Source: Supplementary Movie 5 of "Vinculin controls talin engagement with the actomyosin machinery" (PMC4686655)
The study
Talin links integrins, the cell's receptors for extracellular matrix, to actin. The authors put whole or altered talin into mouse kidney collecting-duct cells lacking talin1 and talin2 (TKO cells), and test what parts of talin do in focal adhesions, the sites where cells attach to matrix.

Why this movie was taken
It compares full-length talin (left, "TalinFL") with talin lacking rod domains R2 and R3, which hold several vinculin-binding sites (right, "TalinΔR2R3"). Both carry photoactivatable GFP, switched on in a chosen region by a 405-nm laser pulse; loss of its fluorescence is then followed (FLAP). Grey shows the GFP channel; the coloured inset in each panel is a fluorescence intensity plot. Live cells on fibronectin-coated glass, spinning disk confocal, 60x objective. The first frame is labelled "Pre-activated"; then one image every 10 s for 5 min, with a printed clock. Playback 5 frames/s. Scale bar 5 µm.

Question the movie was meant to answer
How does the photoactivated fluorescence in focal adhesions change over time with each form of talin?

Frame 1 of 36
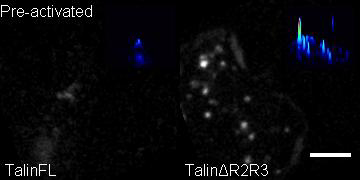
Talin holds these kidney cells to fibronectin: its head binds and activates integrins, while its rod binds actin, directly and through vinculin. In other work, actomyosin pull unfolds rod domains, R3 most readily, exposing buried vinculin-binding sites, and bound vinculin then adds links to actin and helps keep talin in place. Because TKO cells lack their own talin1 and talin2, the introduced form must do this work, so removing R2 and R3 tests how far those domains set talin's residence time. Once a laser pulse marks the talin in chosen adhesions, unmarked molecules that exchange in will stay dark, so fading should mainly report marked talin leaving, plus some bleaching.

Before the pulse, most photoactivatable GFP is dark, so talin in adhesions is largely invisible even where it is abundant. The TalinFL cell gives only a faint patch and a diffuse haze. The TalinΔR2R3 cell shows a dim margin with faint elongated streaks, possibly adhesions or edge folds, and bright round spots scattered through its body. Those spots are probably autofluorescent vesicles or lysosomes, since focal adhesions are usually elongated and peripheral. They already produce the tall peaks in its intensity plot, so these peaks are background and say nothing yet about talin turnover.

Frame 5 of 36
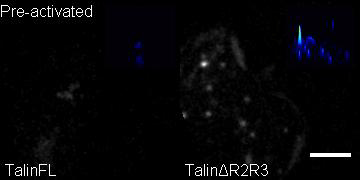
Neither cell's talin has been marked yet, so the loss of light here cannot be read as talin turnover. In the TalinΔR2R3 cell, most of the round spots lose roughly a third to four-fifths of their brightness and several nearly disappear, while the elongated streaks at the margin hold their place and about nine-tenths of their brightness. The imaging light is probably bleaching the vesicles' fluorescence, although some may also be leaving the focal plane. A few surviving spots shift slightly, which fits mobile vesicles better than adhesions anchored to fibronectin and supports the earlier reading.

The steadier streaks are better candidates for adhesions, perhaps showing a little talin whose GFP was already switched on, but a fold of the cell edge could look the same. In the TalinFL cell, the faint patch and haze lose nearly half their light without moving, so they behave like the vesicles rather than the streaks and are probably autofluorescence too. This falling baseline matters because some dimming after the pulse could likewise be bleaching rather than talin leaving, although the streaks suggest that any talin GFP bleaches much less readily than the vesicles.

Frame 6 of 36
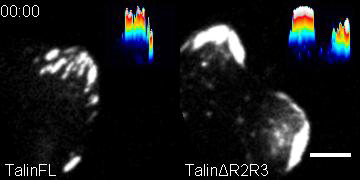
The 405-nm pulse has now switched on the GFP carried by talin in the chosen regions, revealing talin that was already in place; ten seconds or less is too short for these adhesions to have been built. In the TalinFL cell, talin sits in separate elongated adhesions, many pointing inward from the edge, as expected where actin bundles pull on them. In the TalinΔR2R3 cell, it fills broad, nearly continuous bands hugging the margin, so talin without R2 and R3 still reaches the adhesive edge, probably through its intact integrin-binding head.

The bands overlie the earlier marginal streaks, which supports reading those as talin-containing adhesions. The round spots do not brighten, consistent with autofluorescent vesicles, and TalinFL's earlier faint patch matches no adhesion. Haze behind the lower ΔR2R3 band may be unbound marked talin. The flat-topped, saturated ΔR2R3 signal could hide early loss, and its brightness reflects expression and activation as well as binding, not turnover.

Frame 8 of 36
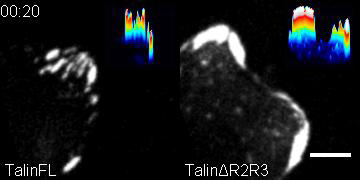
The cytosol of the TalinΔR2R3 cell is now mixing its unbound marked talin. The haze behind the lower band falls by more than half in 20 s, while the cell body between the two activated regions roughly doubles its faint signal. A spread of several micrometres in 10 to 20 s fits diffusion and supports the earlier reading of the haze as free talin. Some may also come from talin leaving the bands, whose cores are too saturated to tell.

The places bordering the concave edge gain signal at the same time: the near tip of the upper band brightens, the upper end of the lower region's arc brightens, and a spot appears on the concave edge itself. These gains exceed the rise in the cytosol, so marked talin is probably binding in adhesions or parts of adhesions that the pulse missed, though a small focus change at the edge could contribute. A narrow gap sharpens within the upper band, suggesting two neighbouring adhesions.

TalinFL behaves differently. Its clustered adhesions keep their shape but already lose about a quarter of their unsaturated signal, the steepest fall so far, while the isolated lower adhesion loses only about 6%. The weak haze behind the cluster fades too. Part of the quick loss may therefore be free talin diffusing away, and part fast exchange; the spared lower adhesion argues against bleaching as the main cause.

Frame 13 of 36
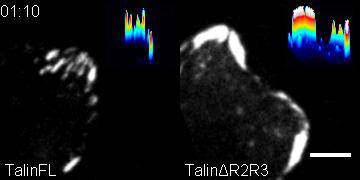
Full-length talin is exchanging out of adhesions that themselves persist. Over these 50 s the TalinFL cluster loses about another quarter of its remaining signal without moving or changing its layout, and the plot's peaks thin while the valleys between them deepen. This fits marked talin leaving one molecule at a time and being replaced by dark talin, plus some bleaching, rather than adhesions coming apart. The fainter inner adhesions become hardest to see mainly because they started dimmer. The isolated lower adhesion loses less, under a fifth, so residence time may differ between adhesions.

TalinΔR2R3 is redistributing as well as leaving. The lower stretch of the arc fades and the lower band draws in at its upper end, its clipped area shrinking by about a quarter. The arc's upper end instead brightens further, as does the tip of the upper band facing it, while the cytosol between them stays nearly level. Talin freed or left free after the pulse is probably being captured there, although part of this could be focus. The arc also resolves into separate segments. The upper bands' clipped cores barely change, but saturation can hide substantial loss, so this is not evidence of slower turnover. A small spot on the concave edge stays fixed, favouring a little bound talin there.

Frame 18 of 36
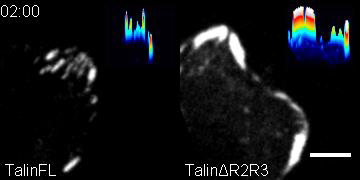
Marked talin keeps leaving both sets of adhesions gradually, with no sudden step, while the adhesions stay anchored. In the TalinFL cell, the clustered adhesions lose a further quarter or so of what remained, and the middle peaks of the plot drop. The large edge adhesions fade just as fast where their signal is not clipped; their bright centres look steadier because they began near saturation. The isolated lower adhesion is different, losing only about 15%, so talin may stay longer in that one, perhaps because of its tension, age or local vinculin.

The TalinΔR2R3 loss is becoming easier to read. The arc's upper end has stopped gaining and now falls with the rest, so release outweighs capture there. The gap between the two upper adhesions deepens, and the clipped areas of the upper-left and lower bands shrink by about a fifth. The band centres remain saturated, so the two residence times still cannot be compared from the bands.

The ΔR2R3 cytosol dims near the lower band and hardly changes in the mid-body, so talin leaving adhesions is not building up there; dilution, rebinding and bleaching probably keep pace with its release. The spot on the concave edge gains a little over surroundings that do not brighten, which fits a small amount of freed marked talin binding there.

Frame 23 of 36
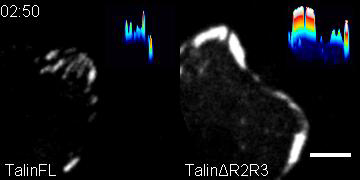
Full-length talin goes on leaving at about the same fractional rate, and the loss now shows even in the centres of its brightest adhesions. The large adhesions at the upper edge of the TalinFL cell drop out of saturation to moderate signal, their plot peaks fall, and the isolated lower adhesion dims too. All keep their position and outline, so marked talin is probably being replaced by dark talin within a lasting scaffold, with some bleaching. The adhesion at the right-hand edge still shows a tall peak, but its unsaturated parts have faded as much as its neighbours, so the peak reflects how much marked talin it started with rather than slower exchange. The isolated adhesion still holds about half of its starting signal, against about a third in the cluster, so loss is uneven there.

TalinΔR2R3 also declines where it can be read: the arc's peaks shrink to around three-fifths of the starting signal, and the lower band's peak narrows. The upper-left band thins further at its margins while its centre stays clipped, and the upper-right one is clipped over most of its area, so their centres still say little about residence time.

The spot on the concave edge stays put without gaining more signal, so the small earlier gain there has ended. The cytosol dims slightly further, again showing no build-up of released talin.

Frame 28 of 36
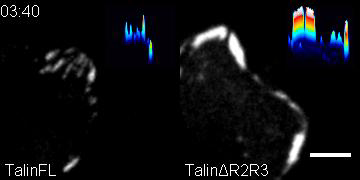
Marked full-length talin continues to leave adhesions that hold their place, at a steady fractional rate of about a fifth per 50 s in the cluster. The right-hand edge adhesion, fading all along like its neighbours, has now left saturation completely, so its plot peak falls visibly. The isolated lower adhesion thins more slowly, and the small edge adhesions below the cluster are down to about a quarter of their starting signal or less, the lowest barely visible. Because the larger adhesions keep their outline, exchange with dark talin, plus some bleaching, still fits better than disassembly. For the smallest ones, disassembly cannot be excluded, since unmarked talin is invisible.

TalinΔR2R3 also declines: the faint signal linking the arc's two brighter segments weakens, leaving them more distinct, and the lower band's clipped area shrinks by nearly a third. These segments probably hold more bound talin than the membrane between them. The upper-left band's cap narrows by more than a third, while the upper-right one loses less, so the ΔR2R3 adhesions also differ among themselves. Their central cores are still clipped, and their brightness is not yet proof of longer residence.

The ΔR2R3 cytosol darkens by about a third or more in this interval. Marked talin is therefore not accumulating as free molecules; dilution into the rest of the cell and bleaching probably outpace a shrinking release.

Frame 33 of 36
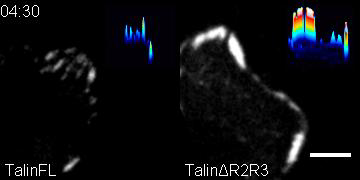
Marked TalinΔR2R3 has now dropped far enough in the upper-left band for its interior to start showing. The uniformly clipped band becomes uneven, with a dimmer stretch between brighter parts, and the left shoulder of its plot cap breaks into separate peaks. This is direct evidence that talin without R2 and R3 is also lost from the core of these thick bands, by exchange plus some bleaching. The unevenness probably reflects several neighbouring adhesions or differing talin density. The band beside it is still largely clipped along its centre, and the lower band narrows further without moving.

TalinFL loses little signal in absolute terms, but the cluster again sheds about a fifth of what it held, the same fraction as in earlier intervals: the inner adhesions fade further into the background, while the larger edge adhesions dim in place. That constant fraction is what a single exchanging pool would give and shows no sign yet of a tightly held remainder. The isolated lower adhesion changes least.

The arc briefly brightens at about 04:10, when its segments look partly joined, but by 04:30 they are as distinct as before and dimmer. A short flicker like this is more likely a focus or edge movement than talin returning.

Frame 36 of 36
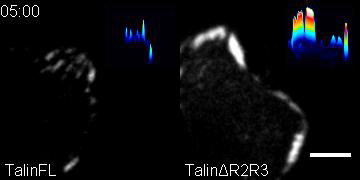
Marked talin is still leaving adhesions of both cells at five minutes, and neither set has visibly come apart. In the TalinFL cell, the remaining plot peaks shorten, the isolated lower adhesion dims in place, and the small adhesions along the edge are almost gone. In the TalinΔR2R3 cell, loss in the upper-left band is clearer: its plot cap falls below clipping over most of its width, and the lower band turns uneven inside. The band beside them remains clipped along its centre. The concave-edge spot and the faint signal joining it to the arc weaken, so any talin bound there is also being lost.

TalinΔR2R3 keeps more signal, but less of an excess than the bright bands suggest. Where the signal was never saturated, the arc retains a little over a third, TalinFL's cluster about a sixth, and TalinFL's isolated adhesion about a third. Part of the gap arose in the first minute, when the cluster fell quickly and the arc gained. Longer residence of ΔR2R3 would fit other work, in which vinculin binding to R2R3 regulates the adjoining central actin-binding site (PMC7039207) and removing R2 and R3 gave larger, more stable adhesions (PMC5472591). The mutant might therefore hold actin better even with fewer vinculin sites, though this movie does not report actin binding.

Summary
Talin bridges integrins and actin in focal adhesions, but individual talin molecules can come and go while the adhesion lasts. Before the pulse, talin was almost invisible and most light came from vesicles that were probably autofluorescent. At 00:00 the pulse revealed separate, elongated adhesions in the TalinFL cell and thick bands along the margin of the TalinΔR2R3 cell. Within 10–20 s, the haze behind the lower ΔR2R3 band spread through the cell body, as expected of unbound talin, and the adhesion ends bordering the concave edge gained signal until about 00:40–01:10. The TalinFL cluster lost about a quarter of its unsaturated signal in 20 s, then a fifth to a quarter of the remainder every 50 s; only the isolated lower adhesion was clearly slower. TalinΔR2R3 faded in its arc after about the first minute, and its thick bands narrowed throughout while their centres stayed saturated, the upper-left one until about 04:30. Because most adhesions kept their positions and outlines, marked talin was probably replaced by dark talin, with some bleaching.

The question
Both forms lose fluorescence gradually over five minutes, without obvious disassembly of the main adhesions. TalinFL shows clear loss across frames 6, 18, 28 and 36. Where signal was never saturated, TalinFL's cluster reaches half in about 100 s and keeps about 17% at 05:00, and its isolated adhesion reaches half in about 190 s and keeps 32%; the ΔR2R3 arc reaches half in about 220 s and keeps 37%. After the first minute the gap narrows, with half-times near 150 s, 190 s and 220 s. That fits slower exchange without R2 and R3, as other work describes (PMC5472591), but the bands exaggerate the difference because their centres are clipped. Bleaching is uncorrected, yet probably minor: in the same study's Movies 7 and 9, TalinFL held by active vinculin keeps about 65–75% after five minutes, if imaging settings were alike. Cells vary too, since TalinFL in Movies 6, 7 and 9 keeps about 20–40%. The direction is suggestive from one cell each; rates need normalised, unsaturated measurements from many cells.

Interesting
First, the ΔR2R3 adhesion ends facing the concave edge gain signal for up to about a minute, and a fixed spot appears on that edge by 00:20, while TalinFL only fades. Free marked talin may be captured where the pulse did not reach, although a focus change or membrane fold is possible. My confidence is moderate. Activating only a distant cytosolic region, with a membrane marker and an integrin-binding mutant, would test this.

Second, the isolated lower TalinFL adhesion loses talin about half as fast as the cluster, whereas the right-hand edge adhesion, despite its tall peak, fades like its neighbours. Local tension, adhesion age or vinculin content might slow exchange in the isolated one. My confidence is moderate that the difference is real and low for the cause. Per-adhesion normalised decay, combined with a talin tension sensor, would test it.

Third, the TalinFL cluster falls fastest in its first 20 s and then settles to a constant fractional loss. Free talin lying over the adhesions may diffuse away first, or a weakly bound pool may exchange quickly. My confidence is moderate to low. Faster imaging after the pulse, with a cytosolic photoactivatable GFP control, would separate these. The broad edge-hugging bands themselves are probably not typical of ΔR2R3, because in Movie 8 the same construct sits in separate, elongated adhesions.

